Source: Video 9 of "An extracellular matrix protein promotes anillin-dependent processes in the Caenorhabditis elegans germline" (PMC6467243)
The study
The authors use the C. elegans hermaphrodite germline to ask whether the secreted extracellular matrix protein Hemicentin (HIM-4) has a role in germ cell division and in the organisation of the germline, and how it relates to the contractile ring scaffold protein anillin (ANI-1).

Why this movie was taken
It follows HIM-4 while germ cells divide. It is a confocal time-lapse of the germline of a living, anaesthetised young adult, apparently the surface view of the mitotic zone described in the text, with no gene depletion mentioned. Green is GFP-tagged HIM-4 (labelled HIM-4::GFP in the frame, GFP::HIM-4 in the caption); red is mCherry::HIS, a histone marker showing chromosomes and nuclei. There is no membrane marker. One panel. The printed clock runs from 00:00 to 14:50, read as minutes:seconds, about 10 s per frame. No scale bar is visible. Two yellow asterisks in the first frame probably mark dividing cells or chromosomes, but the paper does not explain them.

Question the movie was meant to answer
Where is HIM-4 around a dividing germ cell, and does its distribution or brightness change over time?

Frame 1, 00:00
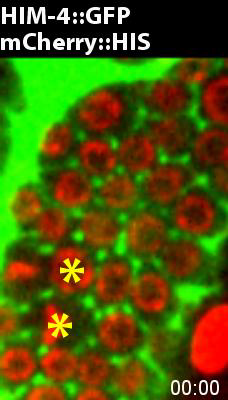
The distal gonad of this hermaphrodite holds a pool of mitotic germ cells, kept proliferating, as known from other work, by Notch signals from the somatic distal tip cell. These cells are incompletely separated: each normally opens through a stable, anillin-containing ring into a shared cytoplasmic core, the rachis, and a dividing cell must build a separate contractile ring to split its nuclei into two compartments. HIM-4 is secreted, largely by somatic cells, and the movie asks whether this matrix protein gathers around a germ cell as it divides.

At the start, HIM-4 fills the space outside the gonad, probably the pseudocoelom, and also forms small foci and wider patches between germ cells, often where several neighbours meet. That pattern fits matrix held in gaps between cells, though without a membrane marker an intracellular pool at the cell edges cannot be excluded. Most germ cells are in interphase, their histone-labelled chromatin ringing a dark centre that is probably the nucleolus. Two cells appear to be in mitosis: one at the gonad edge and one beside the lower asterisk have chromatin condensed into a bar, like a metaphase plate seen side-on. The nucleus under the upper asterisk has bright patches along its rim, so it may be in prophase. No clear HIM-4 band crosses any of these cells yet. The large, intensely labelled nucleus nearby is probably somatic, perhaps a polyploid intestinal nucleus.

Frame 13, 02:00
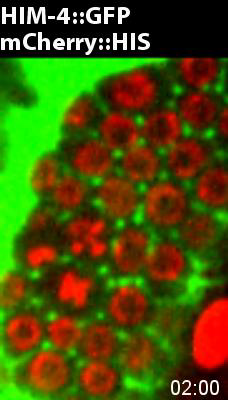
Three neighbouring germ cells are passing through different stages of mitosis, each on its own schedule. The cell by the lower asterisk held a compact metaphase plate until about 01:20, then its chromatin thickened and is now splitting into two joined masses: early anaphase. As known from other work, this transition follows APC/C activation, when separase cuts the cohesin joining sister chromatids.

The gonad-edge cell probably entered anaphase earlier, at about 00:40. Its plate thickened, and a bright, curved chromatin mass now lies on one side of the old plate position with a faint mass opposite, probably the sister set largely out of focus, since the gap between the two widens from about 01:20.

The upper-asterisk cell moves from probable prophase into prometaphase: its chromatin clumped along the nuclear rim, then scattered into separate bodies as the diffuse nuclear histone signal faded. This suggests nuclear envelope breakdown.

HIM-4 foci persist between these cells, but no new band crosses a division plane, so chromosome separation has begun without visible HIM-4 recruitment there.

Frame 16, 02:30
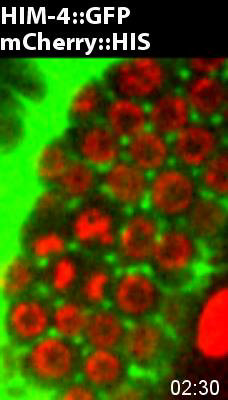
The lower-asterisk germ cell carries its sister chromatids apart in anaphase. The joined masses resolve into two parallel bars by 02:10 and are clearly apart by 02:20, their spacing growing by about half in those 10 s and by only about a tenth by 02:30, so the fastest movement is brief and separation then continues more slowly. Both sets stay compact, without obvious trailing arms, which fits the holocentric chromosomes of C. elegans, pulled along their whole length. Spindle elongation probably contributes, but the spindle is unlabelled.

The upper-asterisk cell is gathering its scattered chromosomes into one cluster with a small dark centre. This fits prometaphase congression, perhaps towards a plate seen obliquely. The gonad-edge cell keeps its curved chromatin mass, with no sign yet of a re-formed nucleus.

HIM-4 foci remain at the borders of the anaphase cell, on either side of the future division plane, but the midzone between its chromatin sets holds only faint, diffuse signal. Any contractile ring now assembling there, as would be expected at this stage, has no visible HIM-4 band.

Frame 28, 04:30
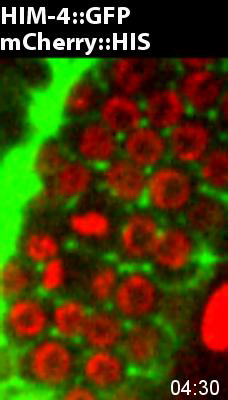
The lower-asterisk germ cell keeps driving its sister chromatin sets apart, fastest until about 02:50 and slowing to a near halt by 03:50. Their spacing grows by roughly half after 02:30, long after the first fast separation has ended. Spindle elongation (anaphase B) probably accounts for much of this slower phase. One set stays compact, while the other becomes dimmer and patchier, from early decondensation or drift out of focus.

The upper-asterisk cell completes congression: its cluster flattens into a bar by about 03:10, a protruding lump is drawn in, and a compact metaphase plate stands by 04:10. It has not entered anaphase, probably because the spindle checkpoint is still being satisfied.

The gonad-edge cell's curved chromatin rounds up and opens into clumps with dark gaps, consistent with telophase decondensation.

HIM-4 foci persist at the anaphase cell's borders, still far apart on opposite sides of the division plane, and the widened midzone between them stays nearly free of signal. Nothing in the HIM-4 outline shows the cell being pinched yet.

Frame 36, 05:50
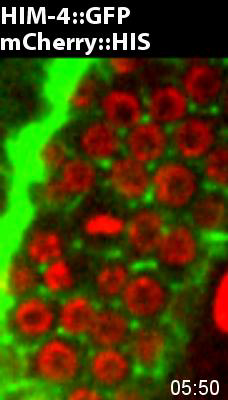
The lower-asterisk germ cell moves from separating its chromatids into telophase, rebuilding two nuclei, and shows the first sign of being pinched. The spacing between its sets barely changes, so the anaphase movement has essentially finished. The dimmer set breaks into a few clumps by about 05:10, then becomes a rounder, small nucleus with a dark centre. The compact set also rounds up from a bar into a lobed mass, a step behind its sister or seen from a different angle. Mitotic phosphorylations are probably being reversed as the nuclear envelopes re-form, though neither is labelled here. The gonad-edge nucleus, already clumped, loosens a little further.

The HIM-4-lined border on the side away from the upper-asterisk cell bows inward midway between the two telophase nuclei, visible from about 05:10–05:50, while the opposite border has hardly moved. This fits a furrow beginning to ingress from one side, a little over three minutes after anaphase onset, with HIM-4 lying along the indenting surface. HIM-4 still forms no band across the midzone.

The upper-asterisk cell stays in metaphase, its plate slightly tighter and no split visible. It has now held a plate for at least 100 s.

A short HIM-4 bar between neighbouring cells persists. The curved HIM-4 line near the large nucleus fades, and the adjacent patch flattens, but the tissue is shifting, so this may be a change of focal plane rather than remodelling of the matrix.

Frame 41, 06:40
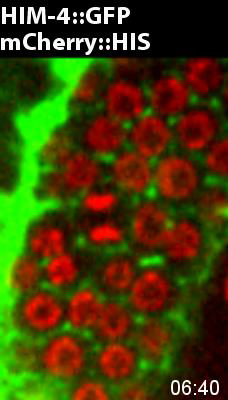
The upper-asterisk germ cell releases its sister chromatids and enters anaphase, so its spindle checkpoint has presumably been satisfied after roughly two minutes with a compact plate. About four and a half minutes have passed since probable nuclear envelope breakdown, within the under-six-minute average reported for germline progenitor mitosis (PMC11706408). The plate thickens from about 06:00, resolves into two joined, parallel bars by 06:20 and is fully split by 06:30. The spacing then grows by about half again by 06:40, so the sets are still moving quickly, as in the lower-asterisk cell. They stay broad and compact without lagging chromatin, as expected for holocentric chromosomes.

The lower-asterisk cell continues telophase while its furrow deepens. The inward-bowing HIM-4 border sharpens into a peak pointing between the two daughters, clear from 06:10, and brightens there. The border on the other side of the division plane remains nearly in place, so ingression is lopsided at this stage. The more compact nucleus loosens into a rounder mass with a darker interior, catching up with its sister.

HIM-4 forms no band in the upper cell's new midzone. A HIM-4-filled wedge extends from the gonad edge between germ cells from about 06:20, but it points near one chromatin set rather than the midzone. It is probably matrix or pseudocoelomic fluid in a gap between cells.

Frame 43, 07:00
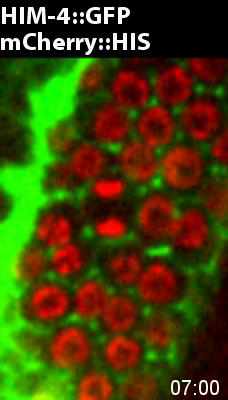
The upper-asterisk germ cell keeps pulling its sister chromatin sets apart, now at a slower, steadier pace: their spacing grows by about a quarter over 20 s, after widening by about half in the previous 10 s. That fits a handover from the first fast separation to spindle elongation (anaphase B), as inferred for the lower-asterisk cell, although the spindle is unlabelled. Both sets remain condensed, parallel and slightly more compact, with no chromatin bridge between them, so neither has begun telophase decondensation.

In the lower-asterisk cell, HIM-4 gathers into a brighter focus at the tip of the indenting border and advances to about half its starting distance from the line joining the daughters. The focus stays midway between the two nuclei, as a furrow tip should, which favours ingression over a static border drifting through focus. The more compact daughter nucleus opens further into clumps with dark gaps.

HIM-4 still forms no band across the upper cell's widening midzone. The wedge from the gonad edge breaks into separate foci by 07:00, lined up nearer one chromatin set than the division plane, so there is no sign yet that they belong to a furrow.

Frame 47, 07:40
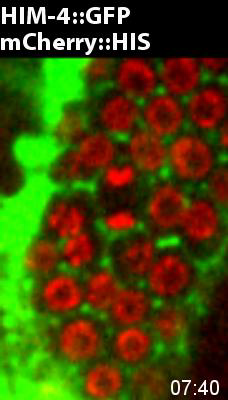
The upper-asterisk germ cell is in late anaphase, its chromatid separation slowing. The spacing between its sister sets grows by only about 15% over 40 s, against a quarter in the previous 20 s, so spindle elongation is probably nearing its limit.

The set farther from the lower-asterisk cell bends into a shallow V whose notch faces away from the midzone, visible from 07:10 and deepest by 07:40. In C. elegans embryos, anaphase chromatin often curves around the centrosome this way, and the same geometry probably applies here, though no centrosome is labelled. Its sister stays flatter, and both remain condensed, so telophase decondensation has not visibly begun.

The lower-asterisk cell is now being pinched from both sides. The leading HIM-4 focus keeps brightening between the daughters, and the opposite border, shared with the upper cell, starts to dip toward it, leaving about three fifths of the original width between them. The two daughter nuclei have also moved about a quarter farther apart since 05:50, which may help divide the cell, although tissue tilt could contribute.

HIM-4 forms no band across the upper cell's midzone. The foci at the gonad edge join into a short bar beside it, still nearer one chromatin set. The HIM-4 pool outside the gonad pinches into lobes, probably as somatic tissue presses against it or shifts through the focal plane.

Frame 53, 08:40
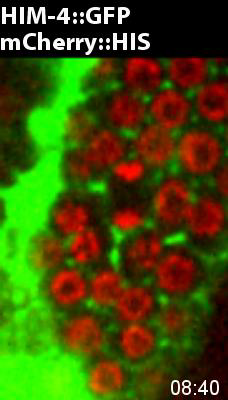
The lower-asterisk cell's two HIM-4-lined furrow sides meet between its daughters. The bright focus advancing from one side lengthens, the border shared with the upper cell folds into a V from the other, and by 08:40 they nearly join as a two-lobed streak across the division plane, nearly seven minutes after anaphase onset and about three after the first indentation. HIM-4 brightens several-fold there since 07:00 while foci elsewhere in the gonad do not, so this is local accumulation rather than a general gain in signal. The daughters can be followed continuously from anaphase. In the authors' companion recording with a membrane marker, HIM-4 likewise fills the fold of an ingressing furrow and then spans the new border. Whether it is bound to the ring region or simply packed into the narrowing cleft is not resolved.

The upper-asterisk cell has nearly finished its faster separation: chromatin spacing grows only about 10% over the minute. The set nearer the lower cell thickens and rounds while the other's V becomes lopsided, yet both remain condensed, so nuclear re-formation is not evident. The HIM-4 bar beside it shortens to a focus that shifts from near one chromatin set most of the way to the midplane, perhaps drawn there by the cortex as a furrow prepares to form.

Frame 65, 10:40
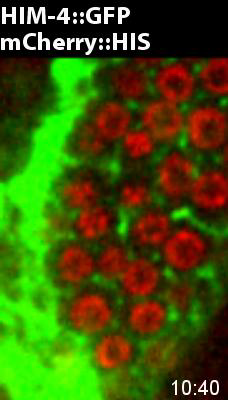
The upper-asterisk germ cell enters telophase and begins to furrow. Its chromatin sets still creep apart, by about 15% over two minutes, so separation has slowed rather than stopped. The set nearer the lower-asterisk cell shrinks to a rounded triangle by 09:40, then dims and breaks into clumps by 10:40; the other loses its V and loosens more slowly. As before, decondensation probably accompanies nuclear envelope re-formation.

The HIM-4 focus on this cell's gonad-edge side settles close to the midplane and moves inward, clearly from about 09:30, roughly three minutes after anaphase onset and so on much the same schedule as in the first cell. It also spreads and dims somewhat. On the opposite side, a fainter HIM-4 border bows inward too and brightens. The gap between them narrows by about a quarter, which fits a furrow closing from both sides, with more HIM-4 on the side facing the external pool. Nothing crosses the midzone yet.

In the lower-asterisk cell, the two HIM-4 lobes fuse. The streak is longest around 09:00, then shortens into a single body that travels with the daughters, while one of them opens into a ring-shaped nucleus. This is what a cleft closing down to a small, lasting border would give. The curved HIM-4 line returns beside the persistent bar, favouring a focal shift over the earlier alternative of matrix loss.

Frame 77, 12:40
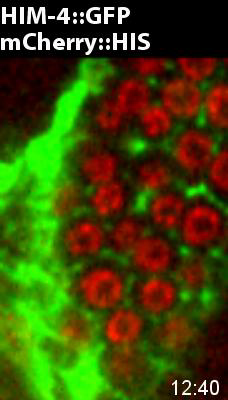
The upper-asterisk germ cell completes most of its telophase while its furrow closes in from both sides. The chromatin set that lagged behind loosens from a solid mass into a clumpy ring with a dark centre by 12:00–12:40, and its sister, nearer the lower-asterisk cell, spreads into a larger, dimmer nucleus. The distance between them grows by only a little more than a tenth, within the change seen between some interphase neighbours, so it may be drift.

On the gonad-edge side, the diffuse HIM-4 patch condenses into a compact focus by 11:00, brightens to 12:40 and moves about a third closer to the line joining the nuclei. The weaker border opposite it also moves in and brightens, mostly after 11:30, so the gap between the two shrinks by more than a third. Both lie close to the midplane. HIM-4 foci elsewhere do not brighten, so this fits matrix carried inward on an ingressing furrow and concentrated as the cleft narrows. It does not yet span the division plane. Focal drift could still contribute, since deeper nuclei appear as the external HIM-4 pool thins.

Between the lower-asterisk daughters, HIM-4 persists as a broader, shorter patch, as expected for a lasting border rather than a transient ring, though it is losing signal overall. The gonad-edge nucleus also rounds up.

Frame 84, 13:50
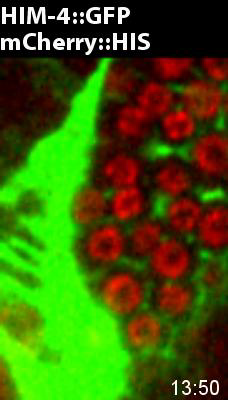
The two HIM-4 fronts of the upper-asterisk cell meet between its re-formed nuclei. The bright gonad-edge focus sends a thin extension inward by 13:20, it links with the weaker front from the far side by 13:30, and by 13:50 HIM-4 forms a streak with a bright and a weaker lobe, lying about midway between the daughters and across the line joining them. This comes about seven and a half minutes after anaphase onset and about four after the furrow clearly began moving, much like the lower-asterisk cell. The repeated course, two matrix-lined sides converging and then fusing, favours HIM-4 accompanying ingression and filling the last of the cleft over a separate deposit made after division. The label cannot tell whether it binds the ring region or is merely trapped between closing membranes.

The HIM-4 pool outside the gonad floods from a frayed strand into a broad sheet, mostly after 13:20, leaving dark fingers that are probably somatic cell processes. That is too fast for secretion, so fluid or focal movement is likelier. Foci elsewhere vanish as the gonad shifts, so drift may have sharpened the final join, but the fronts had been converging steadily for minutes beforehand.

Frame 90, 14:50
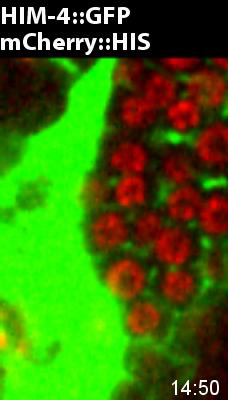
The upper-asterisk daughters keep HIM-4 between them, so the material that crossed the gap last minute is not transient. It travels with the pair as the gonad shifts and keeps a bow-tie shape, a bright core with fainter flares on either side, while the two lobes draw together and the core edges closer to the line joining the nuclei. This fits matrix in a cleft that is still closing down; without membrane or anillin labels, a remaining ring cannot be identified. The nucleus nearer the lower-asterisk cell dims, probably leaving focus, while its sister stays a clumpy ring.

Between the lower-asterisk daughters, HIM-4 also persists but fades, through drift or dispersal. External HIM-4 fills the dark fingers by about 14:20, again favouring fluid or focal movement.

Across the movie, neither of these cells shows a HIM-4 band in metaphase or early anaphase. HIM-4-lined borders then bow in from both sides about three minutes after anaphase onset, brighten as they converge, and fuse some four minutes later. In mouse embryos, hemicentin also gathers at the furrow, and furrows retract without it (PMC3707829). Here HIM-4 fits a role in supporting or stabilising ingression better than choosing the division site, though localisation alone does not show that it is needed, and faint earlier recruitment cannot be excluded.

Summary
The distal gonad maintains a pool of germ cells that divide while, as known from other work, remaining connected to a shared rachis. HIM-4, a secreted matrix protein, fills the space outside the gonad and forms foci between germ cells from 00:00 onward. Three neighbours pass through mitosis on separate schedules. The gonad-edge cell probably enters anaphase near 00:40. The lower-asterisk cell separates its chromatids from about 02:00, stops widening by 03:50 and rebuilds nuclei from about 05:10. The upper-asterisk cell appears to lose its nuclear envelope by 02:00, has a compact plate by 04:10, splits its chromatids around 06:20–06:30, and re-forms nuclei between about 10:40 and 12:40. Roughly three minutes after anaphase onset, HIM-4-lined borders on the two sides of the division plane begin to move inward: from 05:10–05:50 in the lower cell, where one side leads, and clearly from 09:30 in the upper cell. They brighten as they converge, nearly join by 08:40 and at 13:30–13:50, and fuse into a compact patch that persists between the daughters. HIM-4 thus outlines furrow ingression, although neither membrane nor contractile ring is labelled.

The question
The movie answers yes for distribution and local brightness. HIM-4 lies around dividing cells as foci at their borders and forms no visible band in metaphase or early anaphase. It then lines the inward-moving sides of the furrow and collects at their tips, in the lower cell from 05:50 and in the upper cell by 10:40, before spanning the division plane at 08:40 and 13:50. HIM-4 signal there rises several-fold while foci elsewhere do not brighten, so the increase is local. In the lower cell it then shortens and declines by 12:40. A companion recording with a membrane marker shows HIM-4 in the furrow fold, then along the new border. Focal drift and only two fully followed cells limit this. The movie cannot show whether HIM-4 binds the ring region or is concentrated in a narrowing cleft, whether it arrives earlier below detection, or whether division needs it.

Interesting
First, the lower cell's furrow is lopsided in time: the side away from the upper cell indents from 05:10–05:50, while the border shared with that cell barely moves until about 07:10, after the upper cell has entered anaphase. A rounded mitotic neighbour may resist indentation. Confidence is low to moderate because this is one cell in one plane. Three-dimensional imaging with membrane and ANI-1 markers, comparing furrows beside mitotic and interphase neighbours, would test it.

Second, the upper cell's furrow carries about twice as much HIM-4 on the gonad-edge side as on the inner side at 10:40, although both move in. HIM-4 may be supplied from the external pool through gaps at the gonad surface. Confidence is low to moderate. Photobleaching either the pool or the furrow focus would show where the added matrix comes from.

Third, a HIM-4 bar persists between apparently interphase neighbours from 04:30 to 14:50, after a row of separate foci there merged, and resembles the late streaks between daughters. It could mark a partition left by an earlier division, or simply a matrix-filled gap. I am fairly confident that it persists, but not of its origin. Tracking such bars back to a division would test the origin.

